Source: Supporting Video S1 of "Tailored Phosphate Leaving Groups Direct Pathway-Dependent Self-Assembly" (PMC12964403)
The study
A cell-free chemistry study in water. The authors make phenylalanine-derived aminoacyl phosphate esters with different phosphate leaving groups (ethyl, phenyl, naphthyl, dodecyl), react them with amino acid amides to form dipeptides, and examine the material in the sample by microscopy.

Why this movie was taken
It follows one such reaction over time. Boc-FDDP (Boc-protected phenylalanine with a dodecyl phosphate group, 10 mM) is mixed with arginine amide (R-NH2, 10 mM) in 0.6 M borate buffer, pH 9.1; the peptide product is Boc-FR-NH2. A sister movie uses leucine amide instead; the assignment to arginine rests on the file order and the caption text, so it is not certain. Single-panel confocal microscopy; red is Nile Red, a dye that prefers hydrophobic environments. There are no cells. The printed clock runs from 0.0 to 26.4 min over 265 frames, about 6 s apart. Scale bar 10 µm.

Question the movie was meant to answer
What Nile Red-stained structures, if any, are present during the reaction, and do their number, size, shape or brightness change with time?

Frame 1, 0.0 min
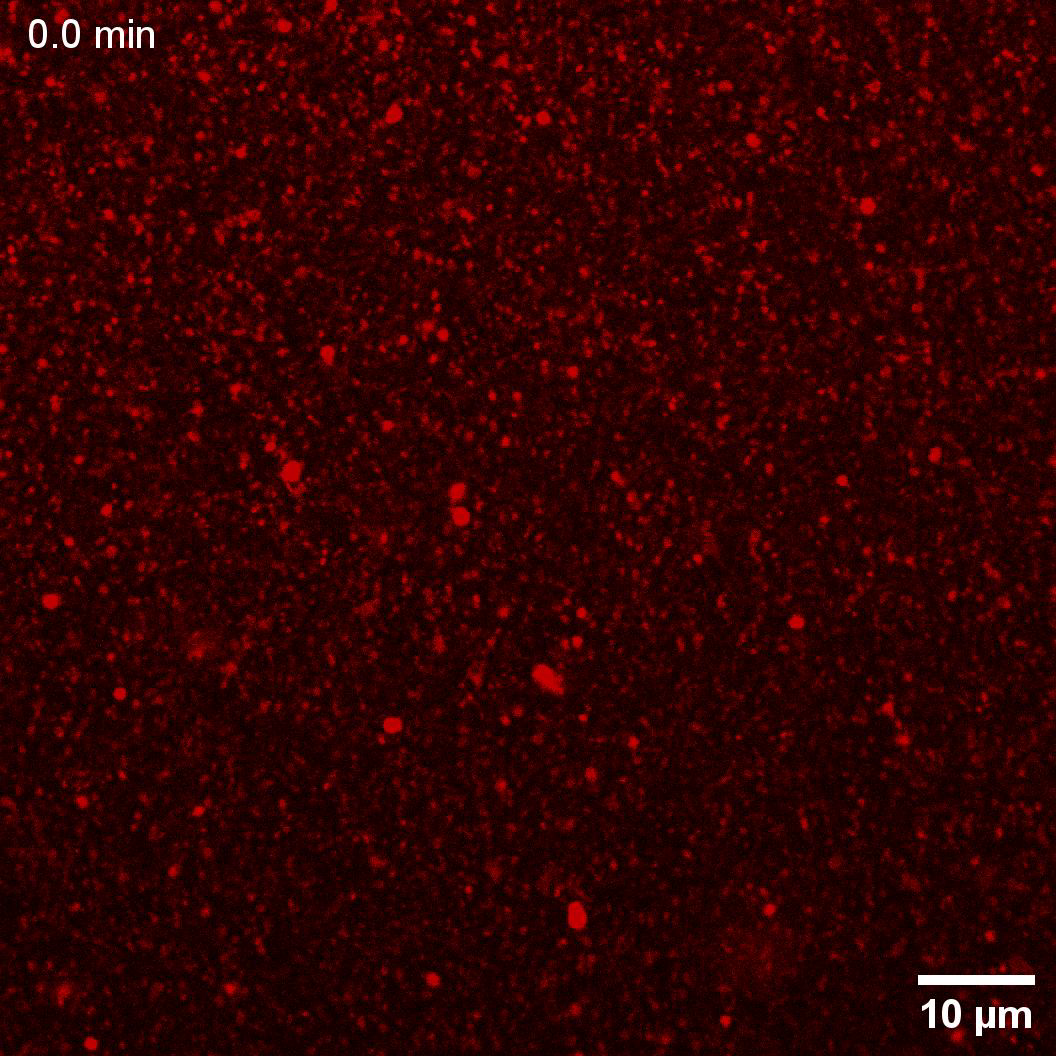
This is a cell-free model of peptide bond formation, built on an activated amino acid that is also an amphiphile. Boc-FDDP joins Boc-phenylalanine through a reactive acyl phosphate bond to an anionic phosphate bearing a twelve-carbon tail. At pH 9.1 much of arginine amide's α-amine should be uncharged and able to attack the phenylalanine carbonyl, forming Boc-FR-NH2 and releasing dodecyl phosphate, itself a surfactant; hydrolysis can compete. The guanidinium side chain stays positive, so arginine amide and the product could pair with the anionic amphiphiles and help them assemble. The movie asks whether such assemblies persist, grow or vanish as the chemistry proceeds.

The mixture is already phase-separated or aggregated at clock zero: Nile Red marks a dense population of hydrophobic bodies, mostly about half a micrometre or less, near the resolution limit, with scattered ones of 1–2.5 µm. The larger bodies look filled rather than ring-like, which favours droplets or compact aggregates over large single-walled vesicles. A touching pair and an elongated body suggest contact or clustering, although movement during the scan could also distort shapes. Dye staining reveals neither composition nor peptide yield, and the delay since mixing is unknown, so these bodies probably contain unreacted Boc-FDDP, but early product may also contribute.

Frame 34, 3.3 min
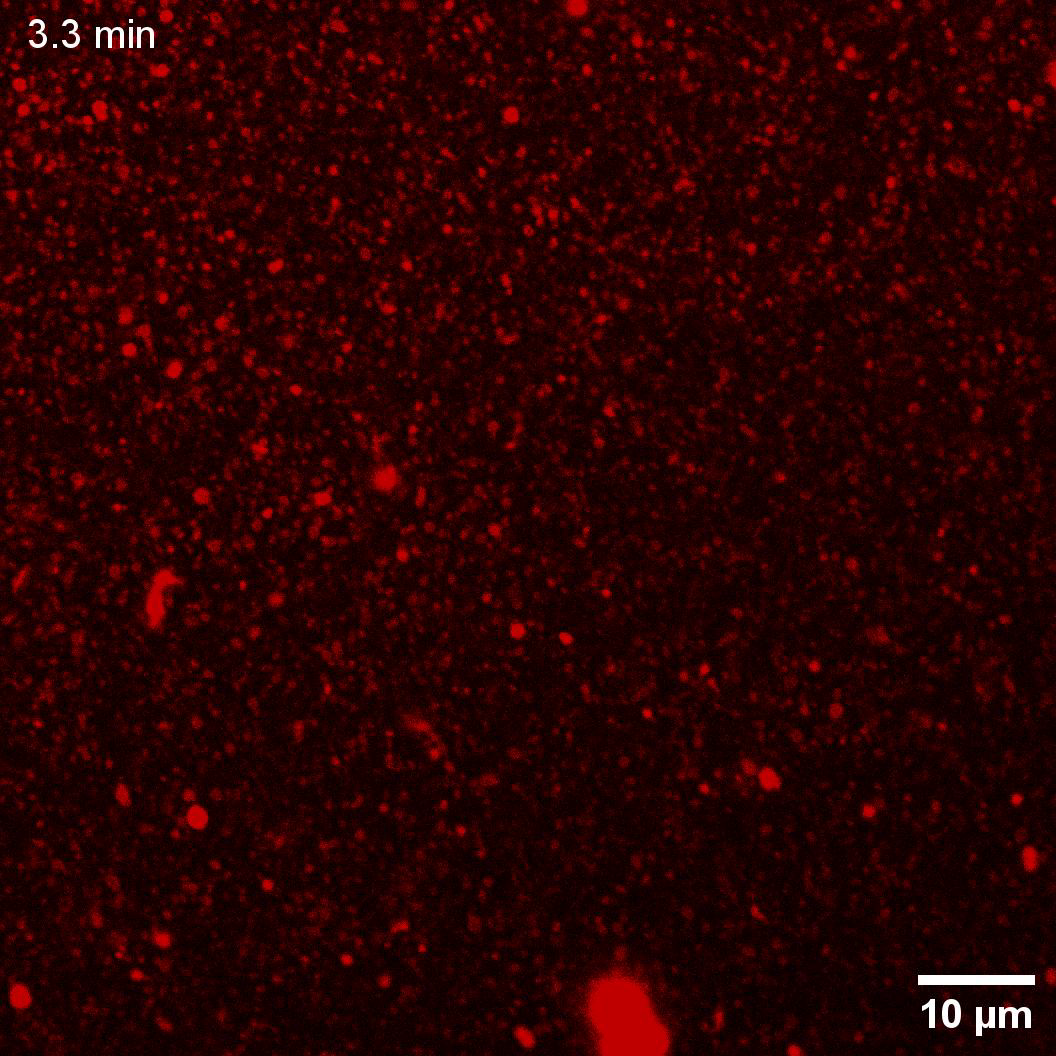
The hydrophobic phase now includes much larger material, but most of it probably arrived rather than grew. A round Nile Red-rich body about 6 µm wide entered the focal plane within 0.4 min, close to where a faint haze lay at clock zero, so it was probably already present above or below focus. A second lobe of similar size then sharpened against it, from a haze beside it, by about 1.1 min. The pair, about 9 by 6.5 µm, drifted and turned but kept its two-lobed outline for the next two minutes. That fits two bodies stuck together or fusing very slowly. A freely flowing droplet pair this small would usually round up within seconds, so the interior or surface is probably viscous, gel-like or partly solid.

Rod-like and curved bodies up to about 5 µm long also appear. One apparently kept its elongated form for over half a minute, making scan distortion a weaker explanation and favouring adhering chains or anisotropic assemblies. The submicrometre population persists, so neither wholesale coalescence nor dissolution has occurred. Its slight thinning in places could reflect drift or focus, and none of this measures peptide formation.

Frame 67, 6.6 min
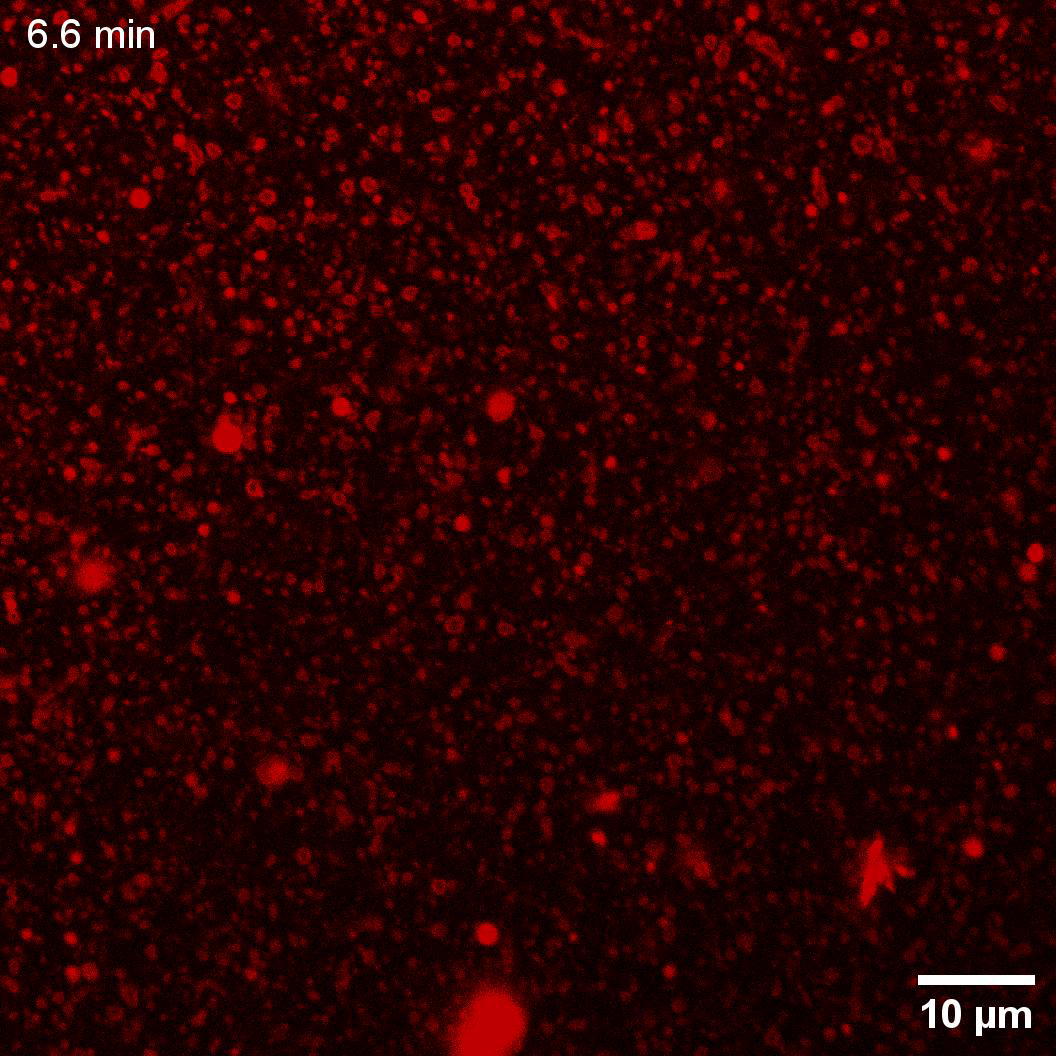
The assemblies are probably reorganising into vesicles while the fine population coarsens. Bodies that were mostly unresolved specks are now commonly 0.5–1 µm wide, and many of 1–1.5 µm show a Nile Red-rich rim around a dim interior, some round and others elongated or folded. The first possible rings appear near 5.0 min and become clearer and more numerous by 6.6 min, so a gradual change is likelier than one focus jump, although focus may contribute. The earlier preference for filled bodies therefore no longer fits the whole population, and vesicles too small to resolve would also have looked filled.

My guess is that released dodecyl phosphate pairs with cationic Boc-FR-NH2 or arginine amide, favouring bilayers; fusion or lipid uptake could enlarge them. Dye-coated droplets remain possible, and hydrolysis could also release dodecyl phosphate. Filled globules persist alongside, and a spiky body about 6 µm long suggests that some material is solid-like. The largest body looks more rounded, but the field edge cuts it off, so completed fusion is not established.

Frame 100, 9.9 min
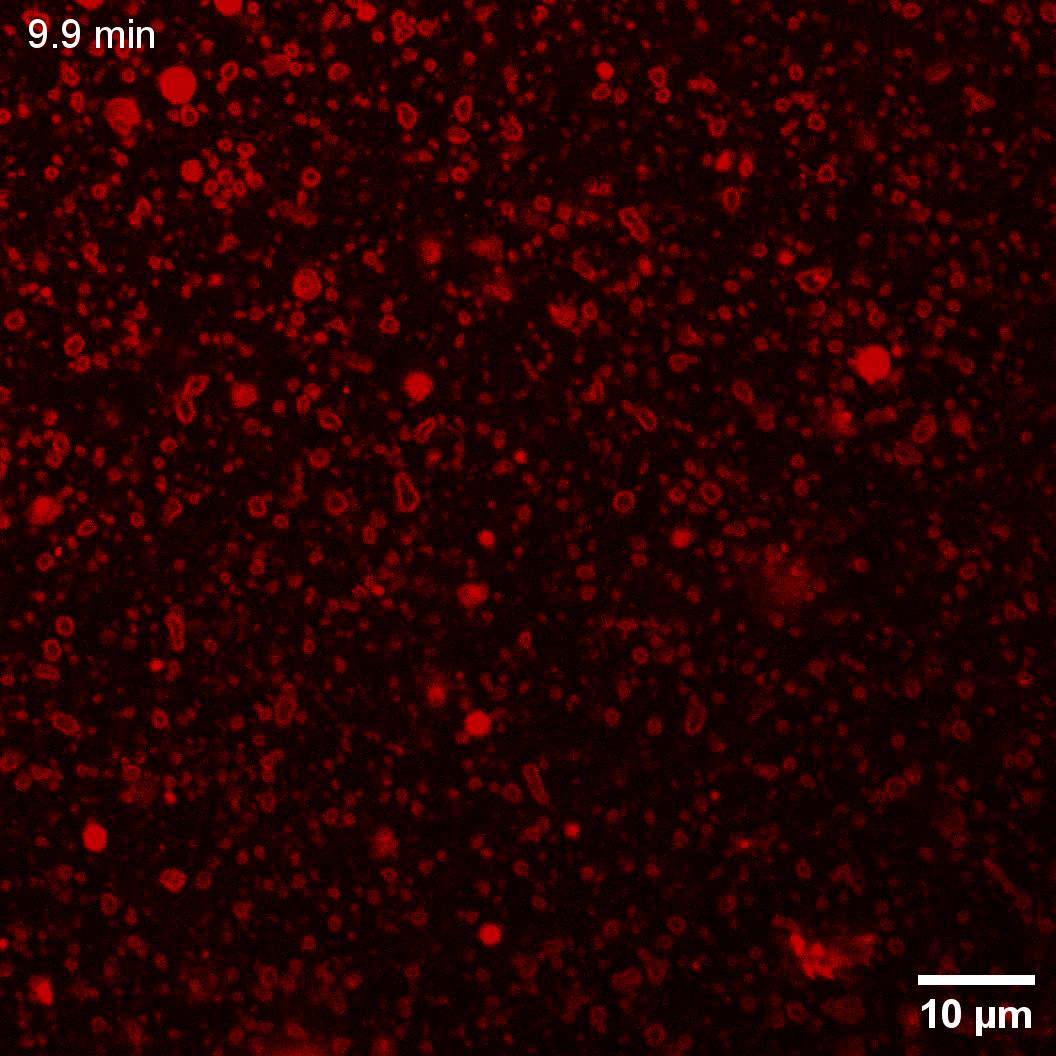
The vesicle-like population keeps coarsening, and its shapes now favour membranes over dye-coated droplets. Nile Red-rich rims around dim interiors become common through the interval. Many rings are 1–2 µm wide, elongated ones reach about 3.5 µm, and the fine specks between them thin out. Since this builds up steadily across the field, it is unlikely to be a focus change alone.

Many rings are oval, angular or tubular. Interfacial tension would round a liquid droplet, whereas a closed membrane with more area than its volume requires can stay floppy or faceted. Fusion would create that excess, as would amphiphile insertion faster than water entry; released dodecyl phosphate and the peptide are plausible suppliers. Some rings sit in touching clusters, but no individual fusion can be followed.

Filled globules up to 3 µm persist, possibly as an amphiphile reservoir. The spiky body nearly vanishes at 8.1 min and is sharp and spiky again by 8.5 min, so it is turning through the focal plane rather than dissolving, and its stiff points favour a solid-like aggregate. The largest body drifts out of view, so its loss is not dissolution.

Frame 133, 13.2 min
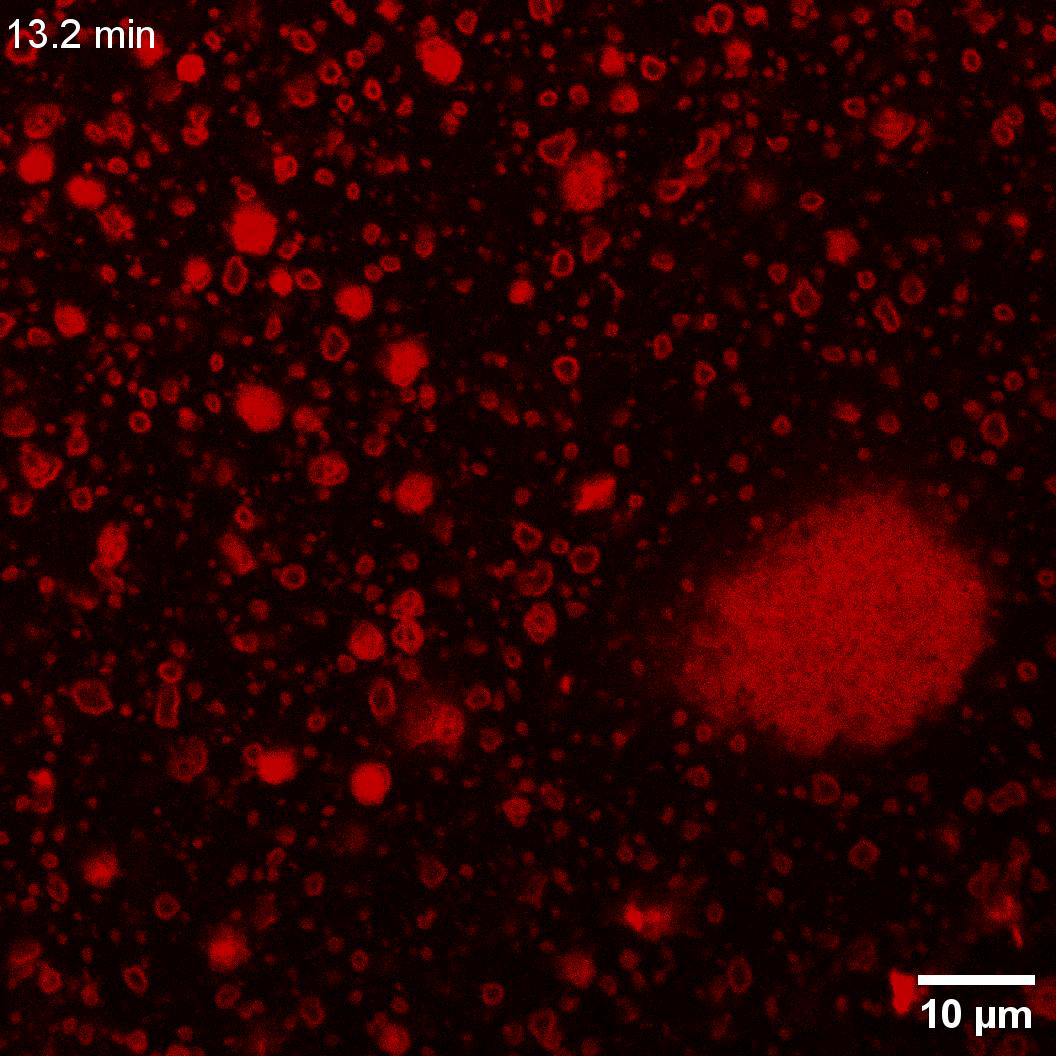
The hydrophobic material keeps coarsening, in both the rimmed vesicle-like bodies and the filled globules, as the fine specks between them thin further. Many rings now measure 1.5–2.5 µm and remain oval or angular, while filled globules are more numerous and reach about 4 µm. Fusion, or transfer of amphiphile from small assemblies to larger ones, could drive this; settling or drift may also bring large bodies into focus. The growth weakens my suggestion that the globules are a reservoir feeding the vesicles, since a draining reservoir should shrink.

The giant body, about 27 by 23 µm, drifted in from beyond the field between 10.4 and 12.6 min, so it did not form here. Nile Red fills it without a distinct rim, yet less brightly than the compact globules, suggesting a more hydrated or loosely packed amphiphile-rich phase, or unresolved assemblies. Its diffuse, uneven border could be a sloping, out-of-focus side. Few small bodies lie beside it, perhaps through capture or exclusion, but no uptake is visible.

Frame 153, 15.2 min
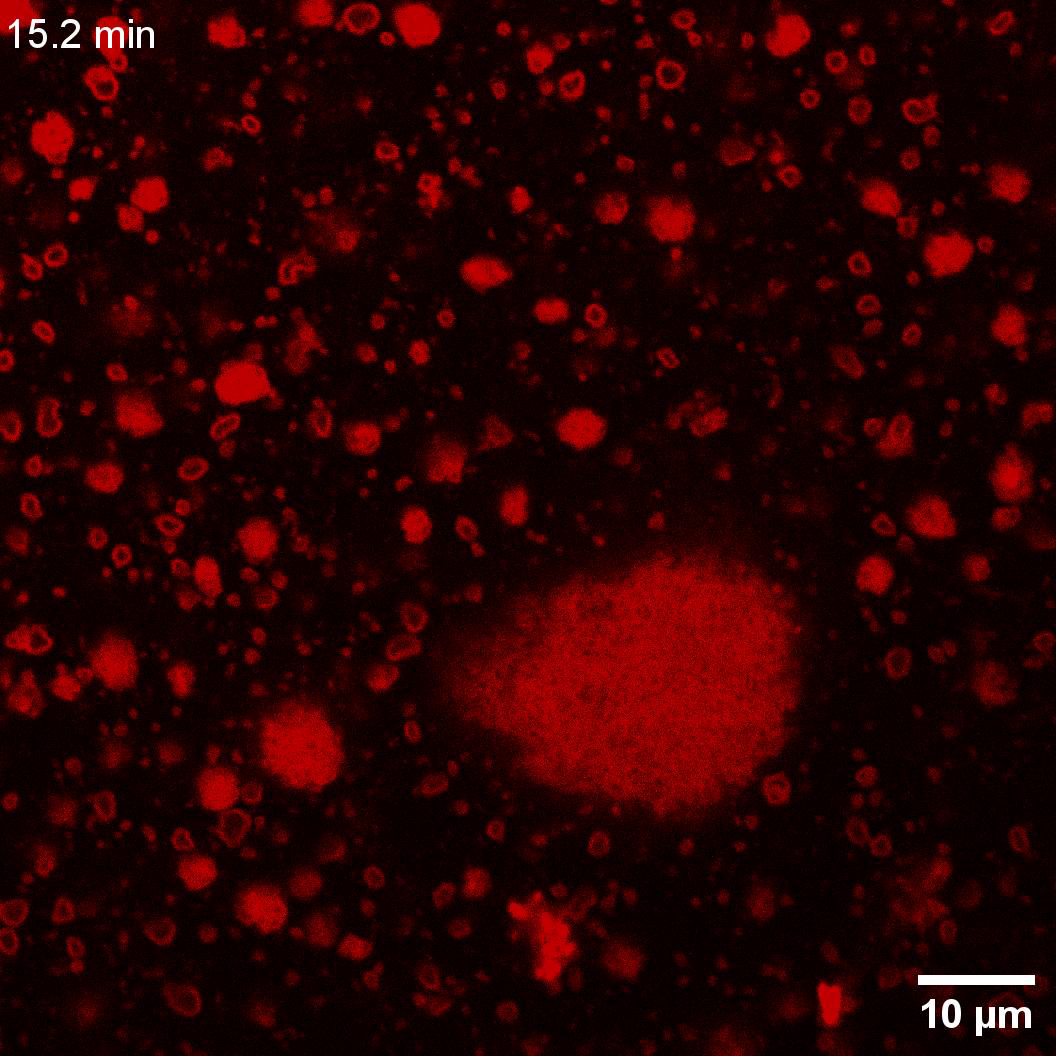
The hydrophobic material keeps shifting toward filled globules, while the vesicle-like population has largely stopped enlarging. Globules 3–4 µm wide are now common across the field, and the rings between them remain mostly 1–2.5 µm and look somewhat sparser. Vesicles might be collapsing or merging into a denser amphiphile–peptide phase, but none is seen converting, and globules settling into focus would give the same trend. The 7 µm globule beside the giant body, for instance, sharpened within 0.3 min from an existing haze, so it was not made here.

The globules' bumpy, angular outlines and the giant body's lopsided shape, which does not relax over two minutes, suggest high viscosity, very low interfacial tension or packed sub-structure such as stacked bilayers. The giant body drifts alongside that globule without fusing or clearly growing; its hazy, tapering side is probably a slope through focus. One ring is curled deeply inward, further supporting a flexible membrane with excess area.

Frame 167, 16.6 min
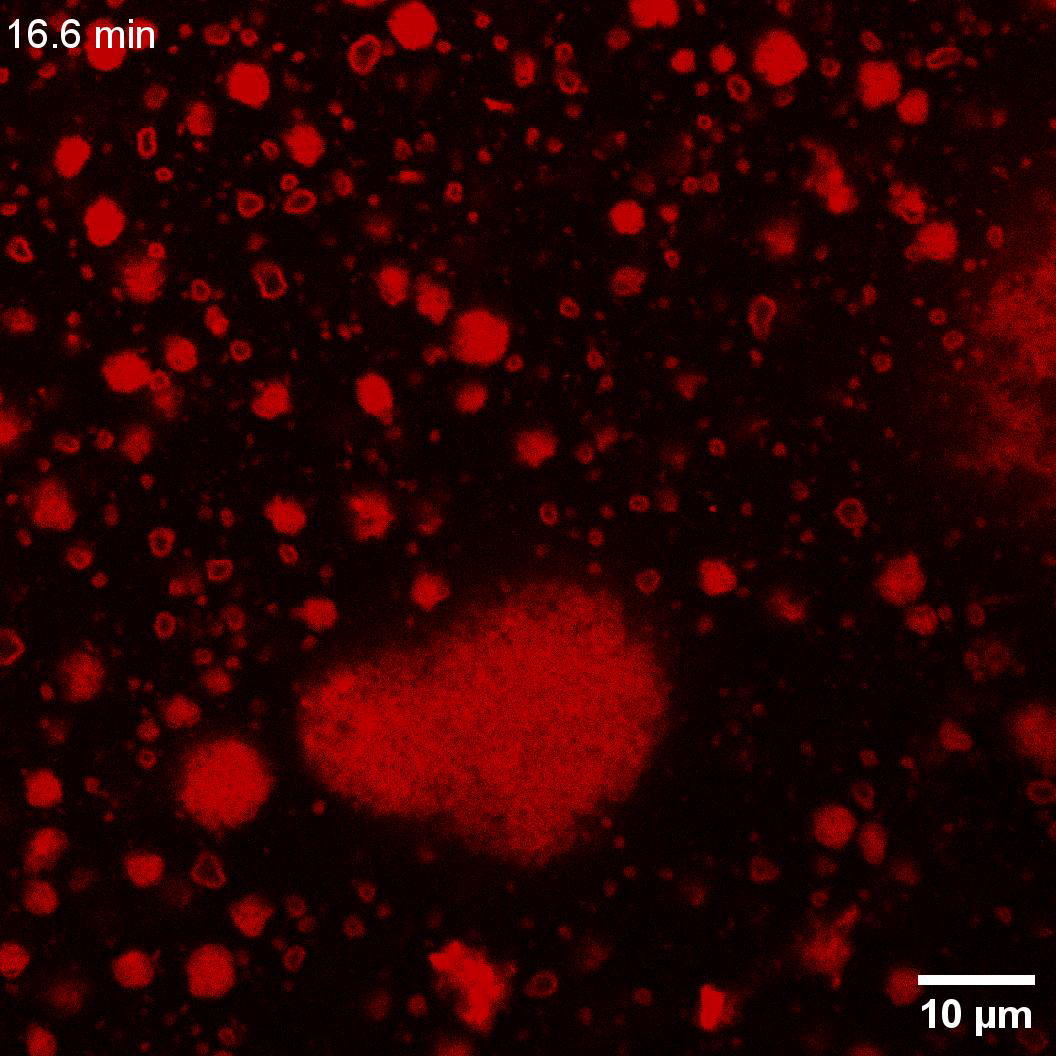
Drift and changing focal overlap explain the largest changes, while the slower shift toward filled globules continues. Rings of about 1–2.5 µm look sparser and globules of 3–4 µm remain common, but no vesicle is seen converting.

The giant body moves about 13 µm, nearly twice as far as most nearby bodies at about 7 µm, so the flow probably differs with depth. Its hazy, tapering side resolves into a distinct lobe. That supports the slope reading and makes growth by fusion unnecessary; a slow turn could bring the lobe into focus. Its notched outline does not round up, again suggesting a viscous or packed phase. Small dim pockets near the lobe's tip may be trapped water. The neighbouring globule turns faint and ragged, then sharp again within about a minute, so its apparent size tracks focus; the gap narrows without contact.

Another diffuse, patchy body enters from beyond the field within half a minute, so it did not form here. The jagged aggregate and a straight-edged bright fragment persist, suggesting that some amphiphile-rich material is solid-like.

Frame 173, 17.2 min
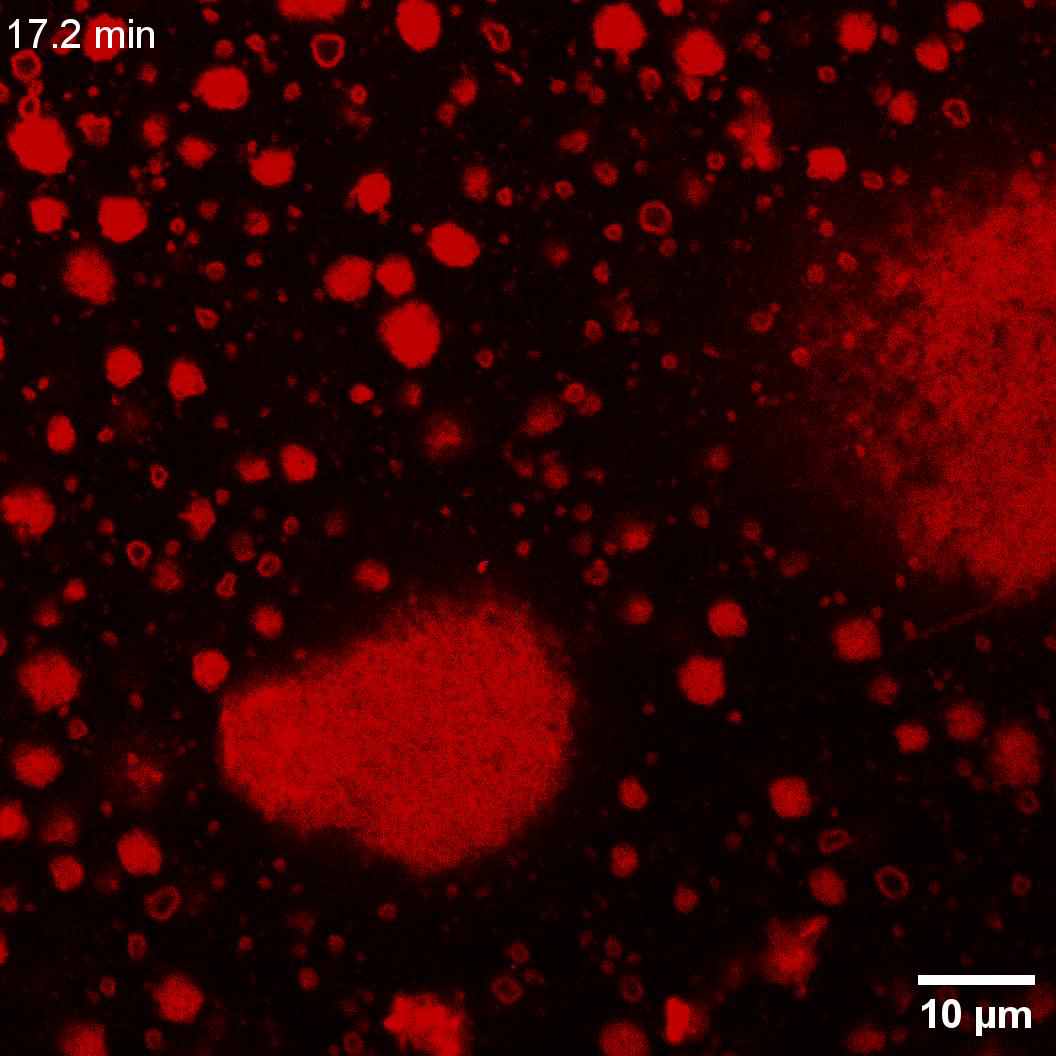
The giant bodies look increasingly like porous, packed assemblies rather than uniform liquid. The second one drifts further in and now spans about 37 µm. Its Nile Red signal is mottled with dim gaps and breaks into separate specks along its margin, as expected if many small amphiphile assemblies were loosely packed together, although a sloping side could exaggerate this. A thin thread about 8 µm long beside its lower edge might be a tubule or a pulled strand, but it is clear only at 17.2 min.

The first giant body keeps its size while drifting about 7 µm. Its notch deepens and then becomes shallow; focus or rotation explains this as readily as relaxation. The neighbouring globule moves with it and fades to a ragged patch, so it has probably left focus, not dissolved or fused.

Three globules close up until they nearly touch, then remain distinct, with the largest still about 5 µm wide. Charged surfaces or a stiff interior could be resisting fusion. The rings show no clear further change.

